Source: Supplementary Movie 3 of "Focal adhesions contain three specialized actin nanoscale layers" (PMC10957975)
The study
The authors work with human osteosarcoma (U2OS) cells and ask what two kinds of tropomyosin, proteins that bind along actin filaments, do in cell adhesion and movement. They used CRISPR/Cas9 to make knockout lines: Tpm1 KO lacks Tpm1.6 and the related Tpm1.7; Tpm3 KO lacks Tpm3.2 and the related Tpm3.1.

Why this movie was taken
It compares random migration of the lines. Cells were seeded on fibronectin-coated (10 µg/ml) 12-well plates and left to adhere for 2 h before filming. Imaging is phase contrast, with no fluorescent marker, one image every 8 min for 25 h. Three panels, labelled in the frames: wild type (left), Tpm1 KO (middle), Tpm3 KO (right). Each panel has its own hour label. The panels do not appear to run in step: in the last frame the middle one reads 25 hour and the other two read 0 hour, so check each label separately. The scale bar in the left panel appears to be marked in pixels; no length in µm is given.

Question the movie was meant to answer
How do cells of each line move and what shapes do they take while migrating, and do the lines differ?

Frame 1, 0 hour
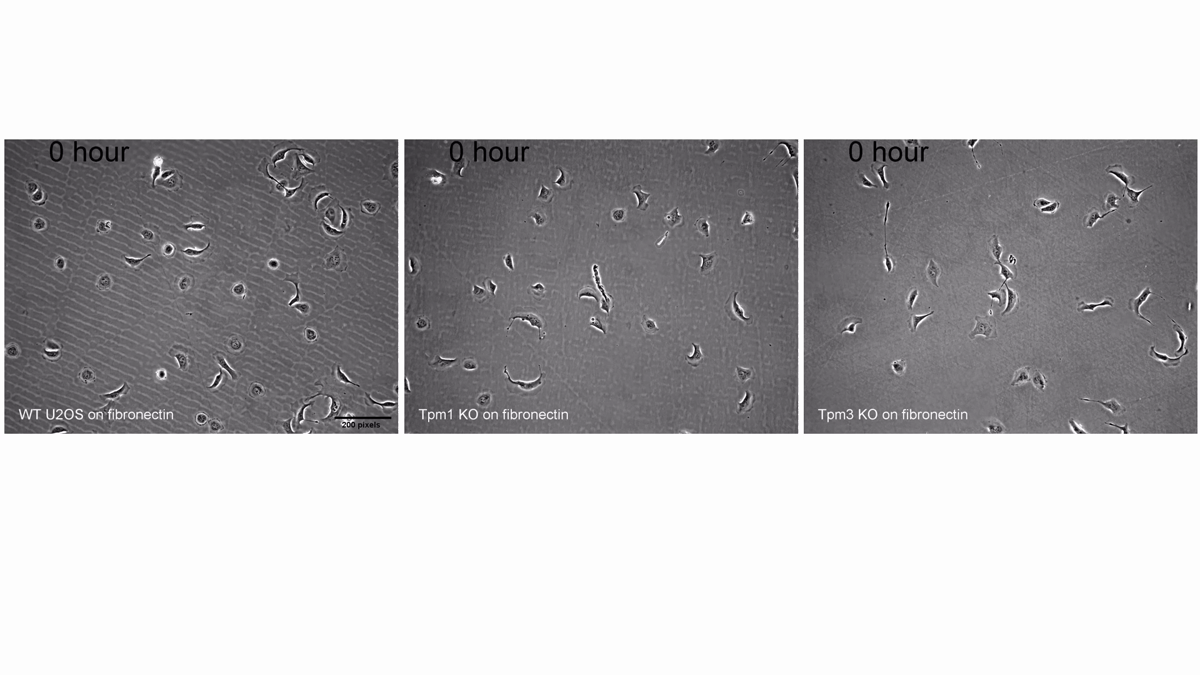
U2OS cells crawl by a cycle: branched actin pushes a thin lamellipodium forward, integrins grip fibronectin and build focal adhesions, and myosin II pulls on actin bundles anchored there, advancing the cell body and freeing the rear. Tropomyosins coat actin filaments and influence which of them myosin and other partners engage. In other work, Tpm1.6, Tpm1.7 and Tpm3.1 are all needed for stress fibres, and in one comparison Tpm3.1 exchanged on them faster than Tpm1.7 (PMC5158027). Removing either pair therefore tests what each contributes to adhesion, contraction and rear release, which should show up as differences in cell shape, speed and persistence.

At 0 hour in all three panels, about 2 h after seeding, the cells have attached and are mostly sparse, so most can move without neighbours. Many wild-type cells are still round discs, probably spread but not yet polarised, while others are crescents, with a thin convex rim that is probably the front and a phase-bright concave edge that is probably the contracting rear. Tpm1 KO cells are also crescents or compact polygons; the stiff, beaded rod lying against two of them has even sides and no cell body, so it is probably debris rather than a process. Several Tpm3 KO cells look elongated, one with a long thin process, perhaps a tail that has not released. Polarity can therefore form without either pair, but one frame cannot show direction or speed, and these shape differences may simply reflect stage of spreading.

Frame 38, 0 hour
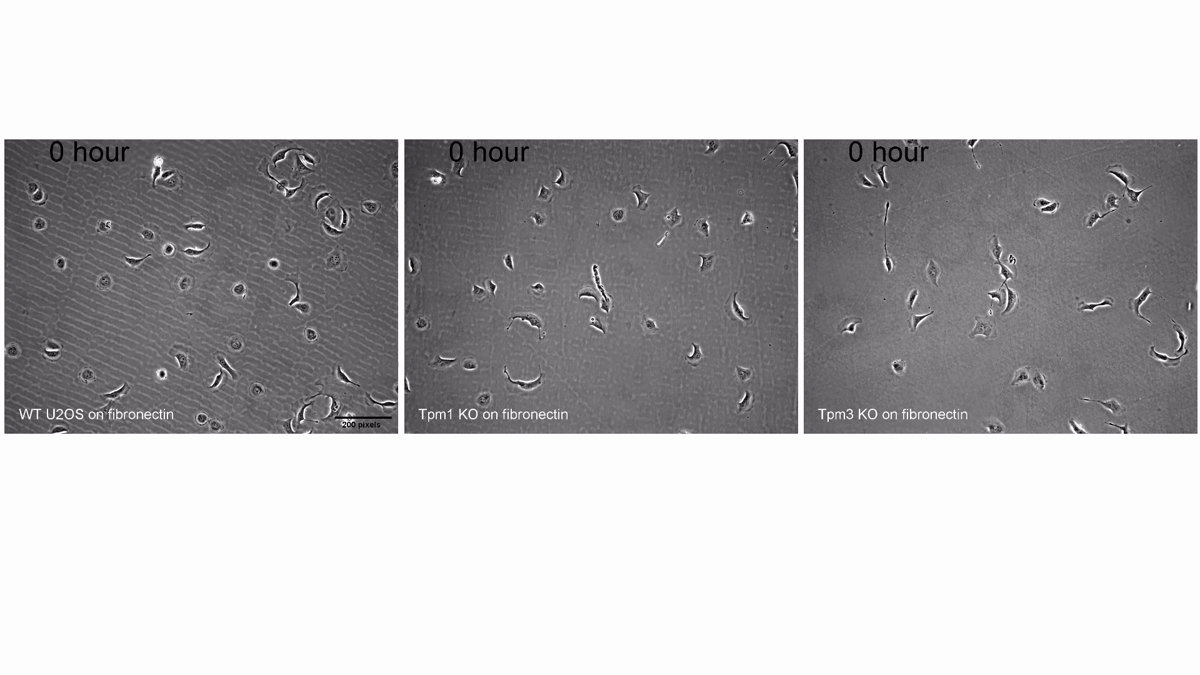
No cell in any of the three lines moved, spread or changed shape over this interval. The wild-type discs and crescents, the Tpm1 KO cells beside the beaded rod and the thin process in Tpm3 KO all keep exactly the same outlines. All three clocks still read 0 hour, so this is the same time point held on screen. It is therefore not evidence that the cells have paused: lamellipodia normally remodel within minutes, and even stationary cells would be expected to ruffle at their edges over a longer interval. Nothing can yet be said about whether losing either tropomyosin pair alters protrusion, rear release or speed.

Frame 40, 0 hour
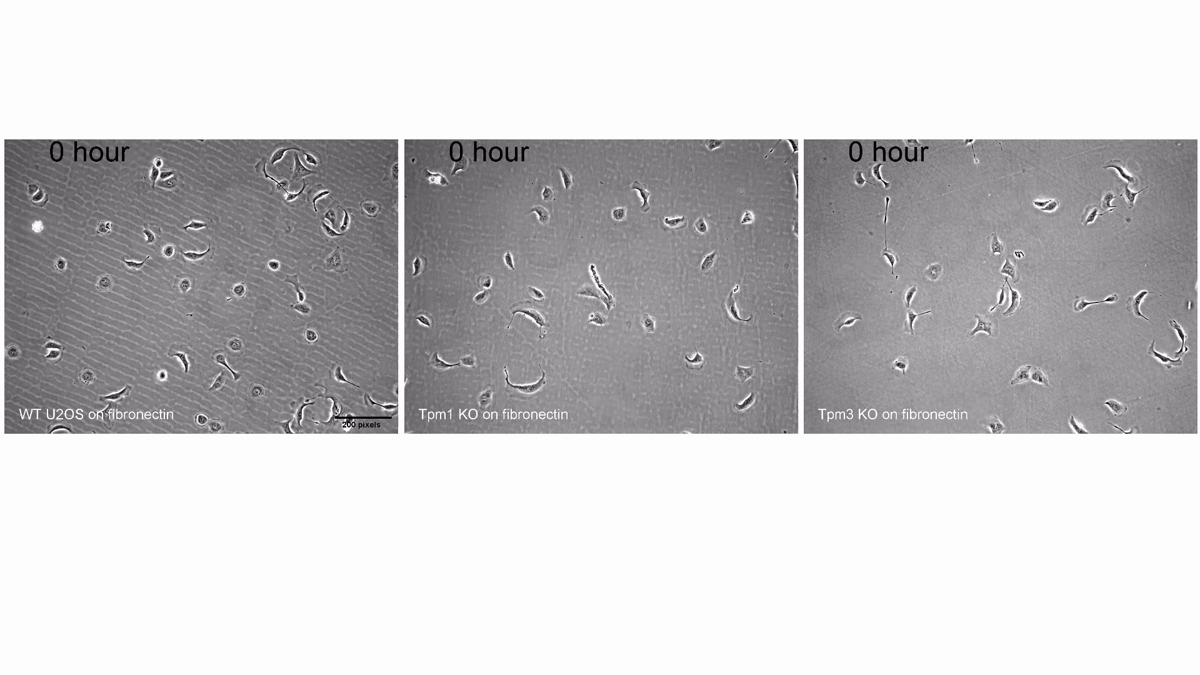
Cells of all three lines are now remodelling their edges and tails, with little net displacement, while the clocks still read 0 hour. At least one wild-type disc has become a crescent, so polarity is probably arising as one edge contracts while the opposite rim keeps protruding. Another wild-type disc has become round and phase-bright, perhaps entering mitosis or detaching.

In Tpm3 KO, a cell near the lower edge has withdrawn its long process, so tail release remains possible without Tpm3.1/3.2. The long-process cell keeps its thread, but its body has broadened into a crescent with a second thin process. A four-cornered cell has drawn its sides inward while its corners hold, as expected if contraction pulls against adhesions there. Another has narrowed to a thin bridge between two broad ends, perhaps competing protrusions.

In Tpm1 KO, a compact polygon has become a crescent, and the loose bright fragment beside it has gone, so that fragment was not its tail. The beaded rod is unchanged. Speed differences cannot yet be judged.

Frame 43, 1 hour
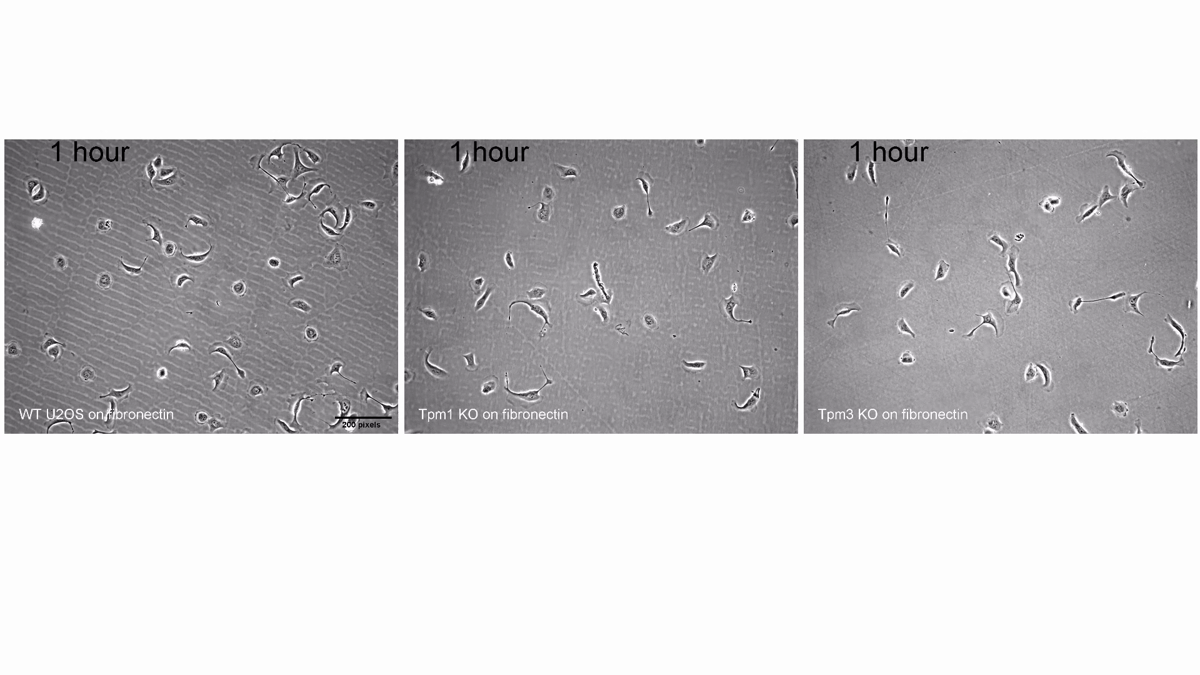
Cells of all three lines are now polarising and shifting position, mostly by less than a cell length, as all three clocks reach 1 hour. Wild-type cells are the most mixed: one disc has become a crescent and a two-ended cell has drawn together into a compact body, while many discs remain round and unpolarised.

In Tpm3 KO, a spread disc has become elongated, and the four-cornered cell now has a broad edge opposite one long tail, as if one set of protrusions has won while a rear adhesion holds. A branched cell has retracted its side process, again showing that release can occur. The two-ended cell still spans its thin bridge, slightly longer, so both ends probably remain anchored. The long thread has become fainter next to its body although the body has moved a little toward the swelling at the far end, so it is probably emptying of cytoplasm rather than being stretched.

In Tpm1 KO, one cell has pulled free of its neighbour and become a crescent; two others now trail tails. Tails therefore form in both knockouts, but line differences remain unproven.

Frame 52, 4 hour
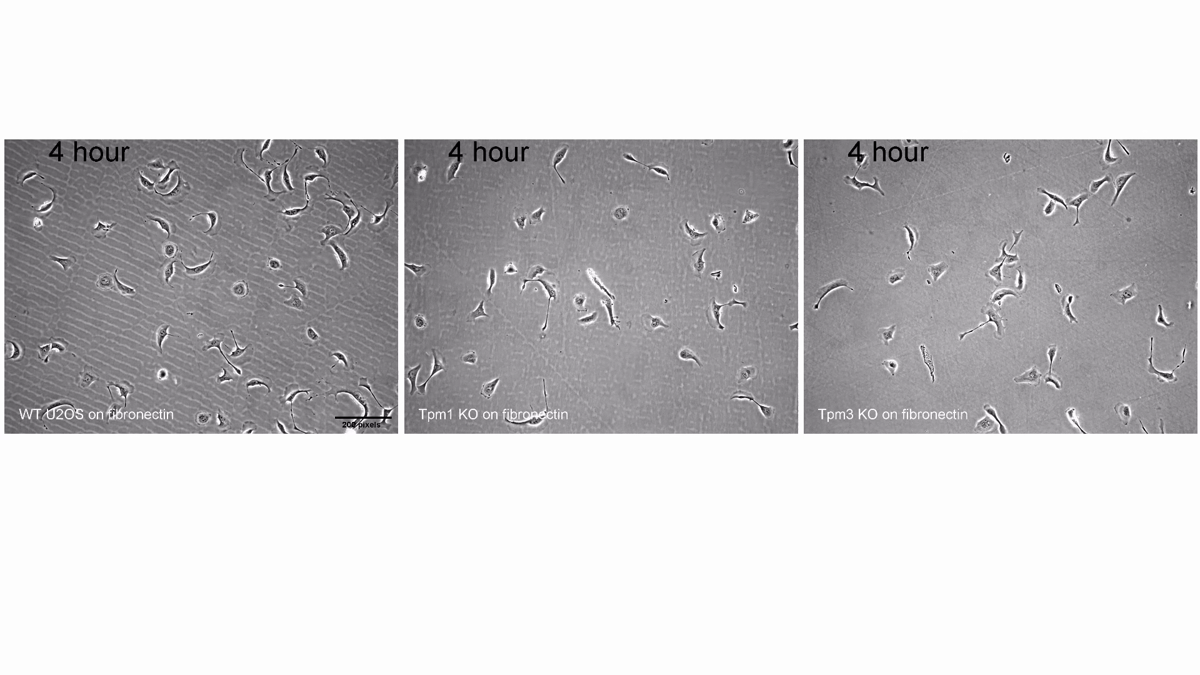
Cells in all three lines are now migrating as well as reshaping, and their movement is set by which adhesions release. In Tpm3 KO, the two-ended cell kept stretching until about 2 hours, then by 3 hours let go of the end beside its neighbour and drew into a crescent at the opposite end. The far foot was therefore an anchor that won, not a tail. The long-thread cell also lets go: between 2 and 3 hours its far swelling is pulled into the body within about half an hour, while a second process stretched out on the other side and was then withdrawn in turn. Both fit contraction overcoming adhesion without Tpm3.1/3.2. Another Tpm3 KO cell, near the edge, still trails two thin arms from a convex front, probably held by two stubborn rear adhesions. A stiff, granular body that drifts in from the lower edge keeps its shape, so it is probably debris or a dead cell.

In Tpm1 KO, a large crescent has advanced convex side first and lost one side arm while the other stretches into a thin thread, supporting that rim as the front and showing that trailing arms also form in this line. The beaded rod shifts as one stiff piece while neighbours move around it.

Several wild-type discs remain unpolarised, but others have become crescents, a pair that faced each other across a cleft has parted, and the crowded group has rearranged. Long arms look most striking in Tpm3 KO, though this is an impression, not a measurement.

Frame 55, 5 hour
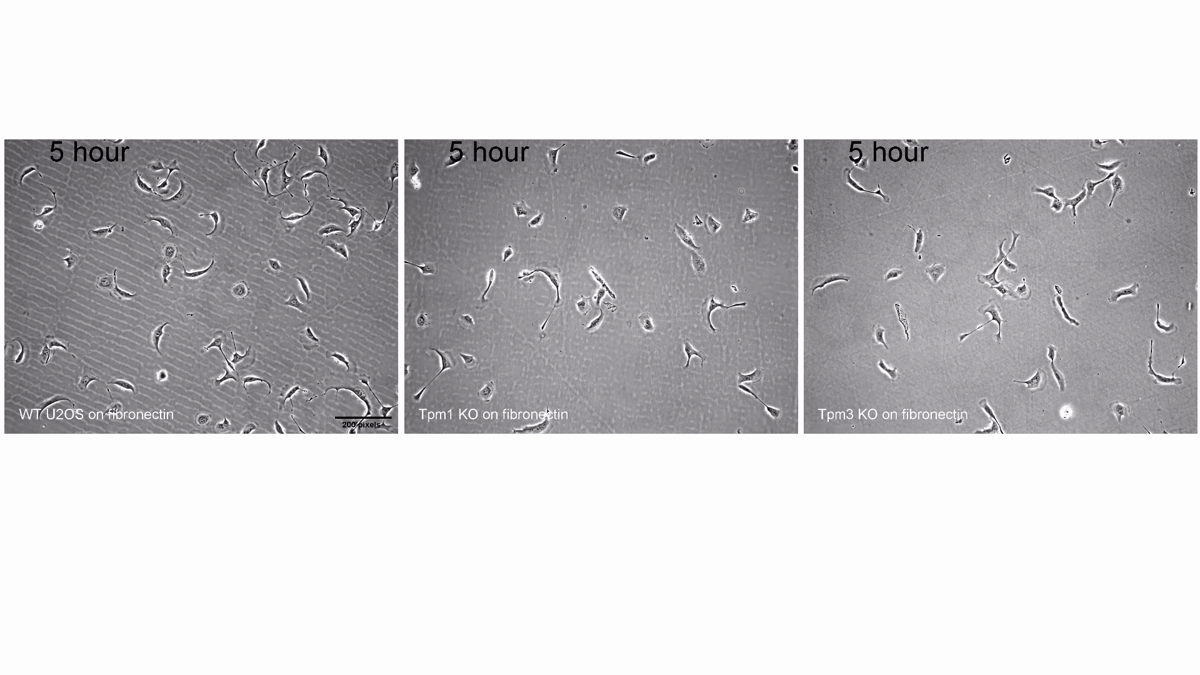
A Tpm3 KO cell near the lower edge has given up its elongated shape and drawn into a phase-bright ball, probably mitotic rounding, in which cells dismantle most focal adhesions (PMC9106588) while cortical tension rises. Detachment or death could look the same until it divides or respreads, since interphase cells losing adhesion also round up by cortical contraction (PMC10165398). If it is mitosis, adhesion disassembly does not require Tpm3.1/3.2.

Elsewhere in Tpm3 KO, adhesions hold. The central fan-shaped cell keeps its long tail while its body shifts and a second lobe stays behind on the lower side, either a split front or a second rear anchor. The two-armed cell still trails its arms, and a short cell has stretched into a long spindle.

In Tpm1 KO, a cell near the centre keeps its large arc and persistent tail, a lower-left cell lengthens its tail, and a compact cell has become three-cornered, so strong elongation is not unique to Tpm3 KO. Several wild-type cells have narrowed into spindles or crescents, but some discs remain unpolarised and nearly stationary.

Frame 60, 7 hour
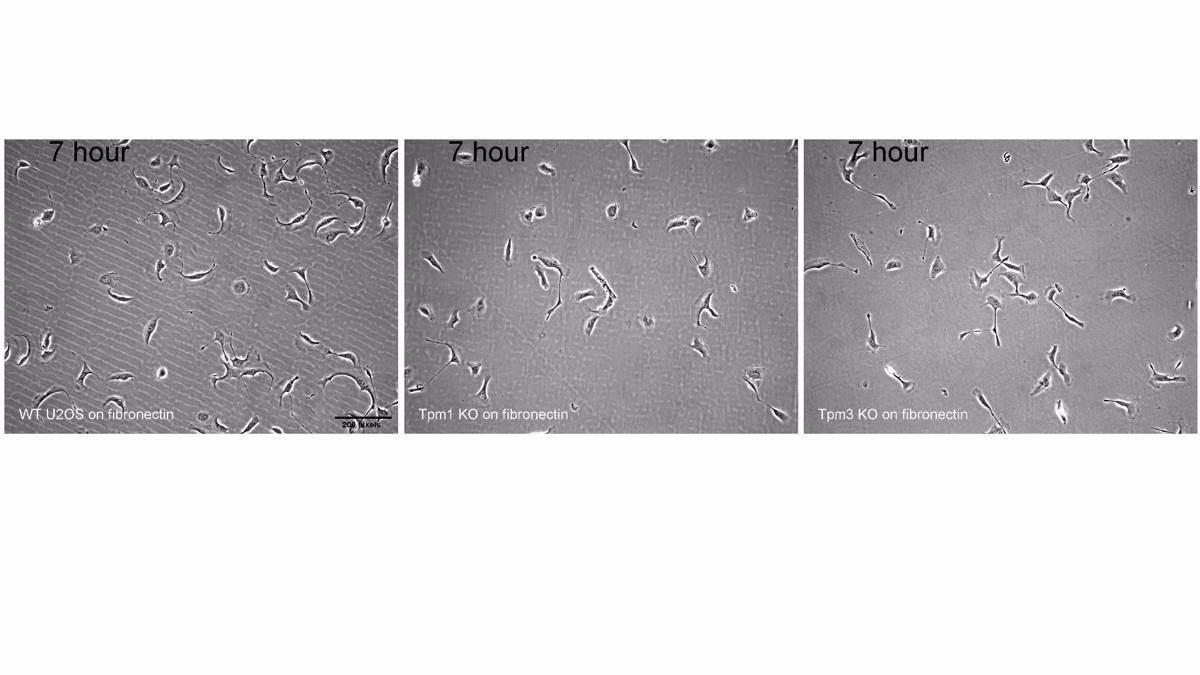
Cells in all three lines keep crawling, and in Tpm3 KO the balance between a pulling front and a holding rear is now especially clear. The central fan-shaped cell pushed its broad edge forward while its rear feet barely moved, so its body was drawn into a narrow stalk ending in two thin arms. Both arms therefore act as rear anchors.

Rear release still occurs: a Tpm3 KO cell near the edge withdrew its long arm by 6 hours and became compact, and the two-armed cell shortened its arms. Losing Tpm3.1/3.2 therefore does not abolish retraction, though it might delay it. The rounded Tpm3 KO cell has elongated while staying phase-bright and single, which fits re-adhesion; no daughters are seen, so its rounding may not have been mitosis.

In Tpm1 KO, the lower-left cell now trails a long thin tail and the central arc has straightened. Wild-type cells are mostly crescents and spindles, with at least one disc nearly stationary.

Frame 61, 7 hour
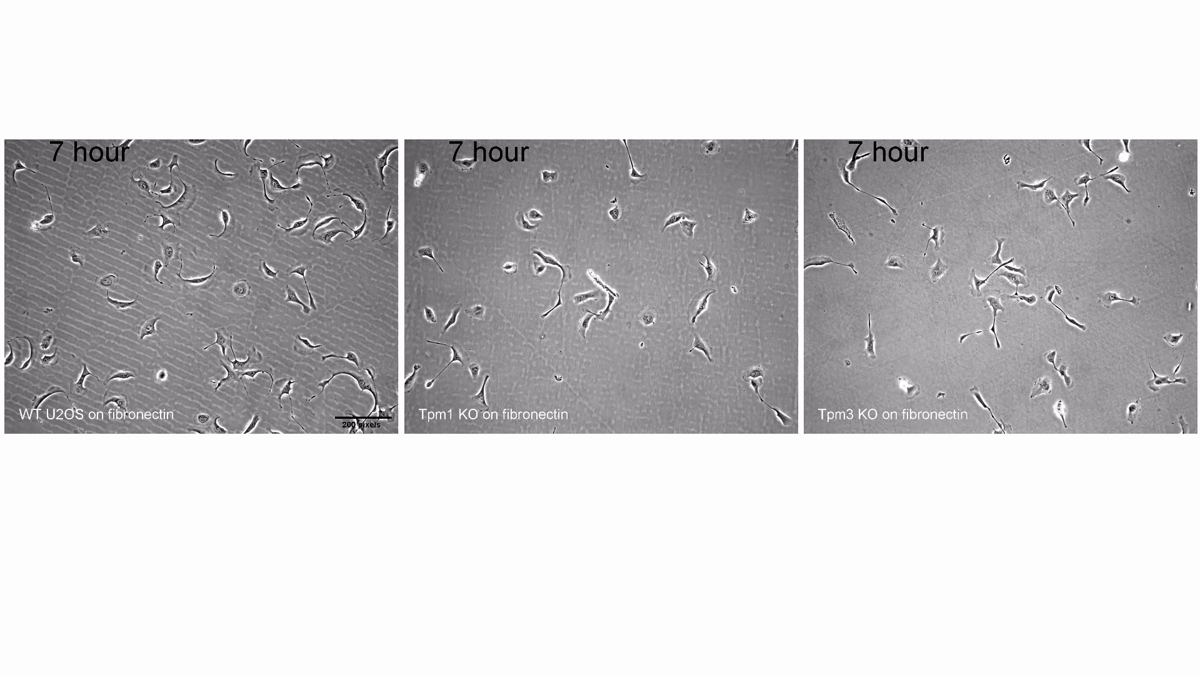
Rear adhesions in Tpm3 KO cells now let go in some cells and hold in others. Near the lower edge, one cell has withdrawn its long tail and drawn into a compact body at its former front; the phase-bright cell has pulled its bright end in toward its spread foot. Both fit contraction winning over adhesion, so cells lacking Tpm3.1/3.2 can retract long tails within about an hour.

The central fan-shaped cell has hardly advanced, probably held by its anchored stalk. The link to its side arm is no longer visible, so that arm has either broken off or thinned below resolution. A right-hand cell is stretching into a new stalk, and the two-armed cell keeps its arms. A cell near the top has become a phase-bright ball, probably mitotic.

In Tpm1 KO, a spindle has become compact, while the lower tailed cells keep their tails. Wild-type cells also reshape, including a spindle that is now three-cornered; the stationary disc persists.

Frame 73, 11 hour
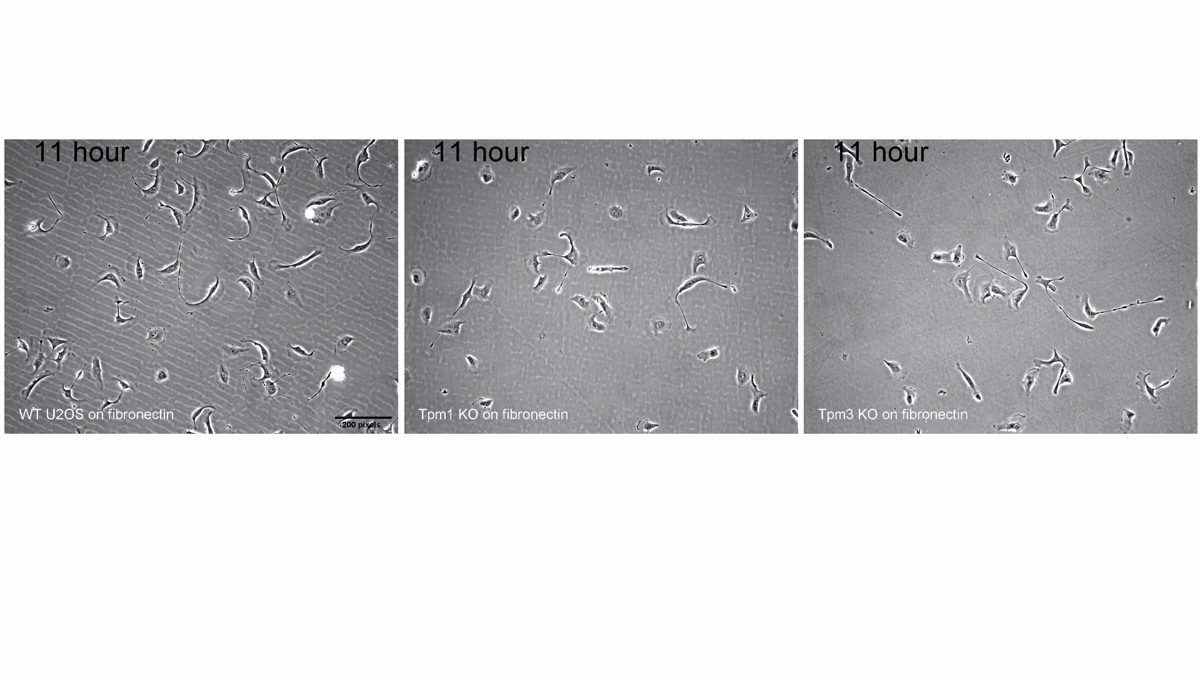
Cells in all three lines keep cycling between stretching and release, and the releases can be abrupt. In wild type, the long arc near the lower corner holds until the clock reaches 11 hour, when one end lets go; about half an hour later its body has drawn into a phase-bright mass on a thin process. Its adhesions probably failed, although rounding for mitosis or death is possible. Another wild-type crescent rounded up at 8 hours beside two neighbours and has stayed bright for about three hours, rather long for ordinary mitosis, so it may be arrested or dying.

Tpm1 KO cells also become strongly drawn out and then let go: the lower-left tail and a long stalk near the lower edge are gone by about 10 hours, after holding for roughly five. The central arc lengthens its tail, then bends into a hook with only a thin remnant, while a spindle stretches between two thin arms. The beaded rod has swung round without bending, strengthening the debris reading.

In Tpm3 KO, one long thread keeps nearly the same far foot, suggesting a persistent rear adhesion. Another cell gains a long beaded process as its far end moves steadily outward and its body goes the opposite way, so two motile ends are probably pulling it thin. The bright cell near the top divides: by 10 hours two bodies face each other across a cleft, and they then flatten and part. Cells lacking Tpm3.1/3.2 can therefore finish cytokinesis.

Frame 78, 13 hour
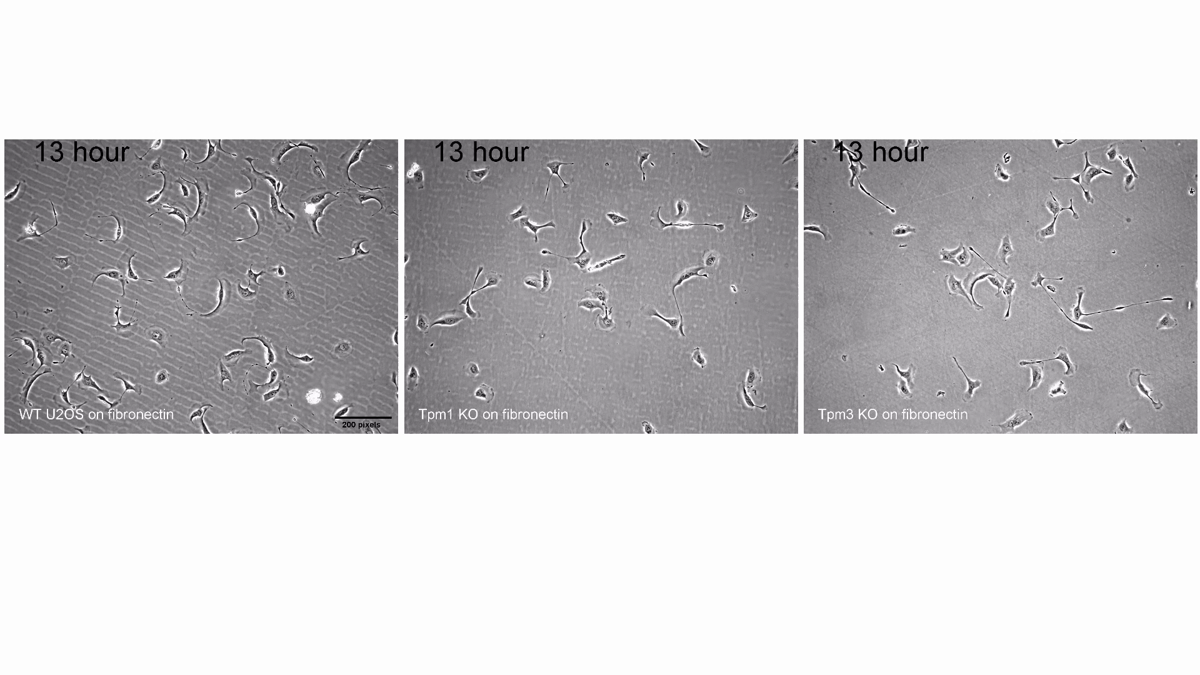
Cells of all three lines keep alternating between stretching and reeling in, and long tails can outlast the contraction pulling on them. In wild type, a long spindle shortens to a club by late in the 12th hour and is compact by 13 hour, as expected when one end's adhesions fail. A nearby curved cell barely advances on a persistent, thin tail. The bright mass has lost its process, moved and become two granular clumps, which favours detachment or death over mitosis. The ball on the wild-type crescent also persists.

In Tpm1 KO, the two-armed cell loses its side arm but stays elongated, the hooked cell spreads into three arms, and another cell draws out a long thin process.

In Tpm3 KO, the beaded process thins to a thread as its far end creeps outward, by about half a cell width, and the body compacts on the other side; the thread is therefore still being drawn from both ends rather than held at one fixed foot. Yet the central stalk has shortened, so release remains possible. A lower spindle has become a fan with a narrow tail, probably a newly broadened front.

